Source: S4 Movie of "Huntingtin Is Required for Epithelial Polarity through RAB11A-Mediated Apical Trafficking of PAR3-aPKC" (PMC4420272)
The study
The authors test whether huntingtin (HTT), the protein mutated in Huntington disease, plays a role in epithelial polarity, membrane trafficking and lumen formation, using mouse mammary gland and 3-D cultures of MCF-10A and MDCK (dog kidney) cells.

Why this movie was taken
It belongs to a live-imaging set comparing control, HTT-depleted and re-expression cysts. Here, MDCK cells stably expressing an shRNA against dog HTT (shHTT2) were transfected with mCherry-tagged full-length HTT that the shRNA does not target, and grown for 4 days in Matrigel. Cysts were given FM4-64 (4 µM, 30 min), a lipophilic dye that labels membranes and endocytic vesicles; it is the reported signal, shown in grey. Single panel, spinning-disk confocal, maximum intensity projection of 50 planes (0.6 µm apart in the caption, 1 µm in the methods). Stacks were reportedly taken every 5 min for 2 h, but this file has only 4 frames, so the frame interval is uncertain. No clock or scale bar is visible.

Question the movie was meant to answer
Where is the dye in this cyst, and does its distribution or brightness change over time?

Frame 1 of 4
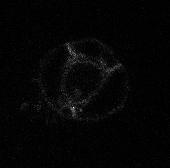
This is a small MDCK cyst, a few kidney epithelial cells around what is probably a single central lumen. In such cysts, cells normally place basal membrane against the Matrigel, lateral membranes against each other and apical membrane around the lumen, and endosomes recycle membrane and apical proteins to build that surface. The study asks whether huntingtin supports this traffic. Here endogenous HTT is depleted and mCherry-HTT is put back, so this cyst tests rescue. FM4-64 inserts into exposed membrane and enters cells by endocytosis, so it reports both surface membrane and internalised vesicles.

At this point the dye outlines a dark central space, and three stronger bands run from it to the periphery, fitting lateral contacts between about three cells in this view. The contacts carry roughly twice the dye of the membranes meeting the centre, which in turn carry about twice that of the faint, patchy basal outline, while the cell interiors are largely dark. The brightest point is a tiny speck on the lowest contact, too small to tell an endosome from noise. The enclosed space fits a lumen lined by apical membrane, but without an apical marker a central cell cannot be excluded. Its darkness suggests that little of the membrane above and below it contributes to the image, so cells there may go uncounted. One frame cannot show whether the dye is moving.

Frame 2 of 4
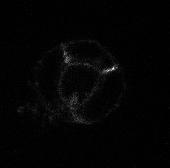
The cyst keeps its architecture while the FM4-64 pattern changes unevenly among the cell contacts and the membranes facing the centre gain nothing. The same three contacts still meet a dark central space, so the cells have held their neighbours and the probable lumen has neither collapsed nor filled. One lateral contact now carries the strongest dye, about twice its earlier level, as a sharp line running from the central space almost to the basal edge. At a second, which is no brighter on average, dye is concentrated in a patch near the inner corner, where apical and lateral membranes would meet. The third has lost about half its peak signal and is now a diffuse patch reaching toward the centre.

Vesicles moving along or just beneath these membranes could produce this shift, but so could contacts turning more or less edge-on as the cyst moves and changes shape slightly. The cell interiors stay largely dark, so there is no sign of bulk uptake into the cytoplasm, and the contacts do not brighten together. With the inner border still faint, this is not yet a directed flow toward the apical surface.

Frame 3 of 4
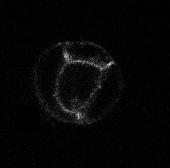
The cells now carry more FM4-64 along the membranes facing the central space, the change expected if endocytosed membrane is being delivered to the apical side. These membranes were faint and broken before; they now form an almost continuous, beaded border about twice as bright, strongest in the upper cell and along the lower left. Diffuse dye also lies just behind the upper cell's inner membrane, where subapical endosomes would sit. The lateral contact that dominated earlier no longer stands out, because the other two have caught up with it, and dye at the lowest contact is concentrated near the corner where its two cells meet the space.

Tight junctions form a fence that limits lipid mixing between lateral and apical membrane (PMC9289151), so vesicle transcytosis is a plausible route, though no vesicle can be followed here. The space also looks fuller and slightly longer, with a smoother, outward-bowed left side, and reaches closer to the base, which strengthens the lumen reading. However, the contacts and the basal outline have each brightened by about two-thirds and parts of the basal outline have sharpened, so further dye uptake throughout the cyst, brighter display, or a shift in focus or tilt could explain much of the gain.

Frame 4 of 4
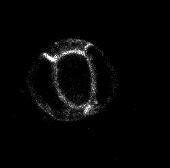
The cells now carry FM4-64 around the whole central space, so the apical label seen earlier has persisted and grown rather than flickered away. The lining is thicker and almost twice as bright, most strongly in the upper cell, with the left and right cells about half as bright. The lateral contacts have not emptied: they have brightened nearly as much, and the upper-left one is now brightest. The basal outline is also brighter, at the left and upper cells, yet still carries only about a third of the apical signal. The dye is therefore building up on most membranes, or is displayed more brightly, and only a small part of the latest rise is specific to the apical side. The diffuse, grainy dye in the upper cell could be endosomes. Continued vesicle delivery fits, but dye leaking between cells could label that membrane directly, and a dark lumen does not exclude this because FM4-64 is nearly non-fluorescent in water.

All three contacts have swung the same way around the centre, by roughly 20 to 30 degrees, so the cyst has probably rotated, as MDCK cysts can, or been turned passively. The lumen is more oval and smoothly lined but hardly larger; the upper cell has thinned by over a third while the left one has thickened, so the lumen has mainly changed shape and place within the cyst. The pattern fits rescue by mCherry-HTT: a control cyst in this set also ends with a complete bright inner border, while depleted cysts fill with diffuse dye around several cavities.

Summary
MDCK cysts build a lumen by separating apical from basolateral membrane and by recycling membrane through endosomes. FM4-64 labels exposed membrane and enters by endocytosis, so over time it can report this traffic. The frame interval is uncertain, so times are frame numbers. In frame 1, about three cells surround a dark central space, with most dye on their lateral contacts and a faint, broken inner border. In frame 2, the dye pattern shifts among the contacts while the inner border stays faint. In frame 3, the membranes facing the space form a nearly continuous border, about twice as bright. By frame 4 that border is complete, thicker and brighter again, but the lateral contacts brighten too and the basal outline rises from a much lower level. The space stays open throughout and becomes smoother and more oval. Apical delivery of endocytosed membrane is a plausible cause, but no vesicle was followed. The dark space is probably the lumen, though no apical marker confirms it.

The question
Dye lies mainly on lateral contacts at first (frames 1 and 2), then also around the whole probable apical membrane (frames 3 and 4), with weaker basal label. Apical brightness rises almost fourfold over the movie, lateral brightness about threefold and basal brightness about twofold. The apical side therefore gains most, but its signal relative to the contacts rises only from about 0.45 to 0.56. Display floor and range are not constant (frame 4 has a zeroed background and some clipped bright membrane), and focus or cyst movement could contribute, so absolute brightness and ratios to the dim basal outline are only approximate. The movie does not show the route: transcytosis, paracellular leakage and late direct labelling all remain possible.

In the study's control cyst (S1 Movie), the inner border goes from about a fifth as bright as the contacts to equally bright. In both depleted cysts (S2 and S3 Movies), dye instead spreads through the cell mass around several cavities. The rescue cyst resembles the control in its single dark lumen and complete apical border, but its apical gain relative to the contacts is smaller. This supports at least partial rescue by mCherry-HTT; one cyst per movie cannot measure its extent, which needs many cysts with uptake timed and quantified.

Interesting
1. The contacts turn together around the lumen by roughly 20 to 30 degrees between frames 3 and 4, and less and unevenly before, without visible neighbour exchange. This could be collective rotation driven by basal motility. I am fairly sure of the turn, but unsure that it is active. Tracking nuclei and matrix beads, with and without Rac or Arp2/3 inhibition, would test it.

2. The lumen becomes longer and narrower, with its length about 1.2 times its width in frame 1 and 1.5 times in frame 4, while the cyst's outline changes little. Its area seems to grow by about a third between frames 2 and 3, where the earlier border is indistinct, and hardly at all afterwards. The upper cell then thins by over a third as the left cell thickens. Fluid pressure or uneven cell tension could reshape the lumen, but a different section through a turning cyst could look the same, so confidence is low to moderate. Lumen volume measured in 3-D, with CFTR or myosin activity altered, would separate these.

3. The upper cell has more diffuse interior signal in frame 4 than its neighbours, where weak dye may be hidden by the zeroed background. It could hold more endosomes; the control cyst and a cyst rescued with active RAB11A (S15 Movie) also gain diffuse dye behind the apical border late on, so mCherry bleeding into the dye channel is not needed to explain it, though not excluded. Confidence is low. Imaging mCherry alone before dye addition, then correlating its level with RAB11 endosomes cell by cell, would test this.

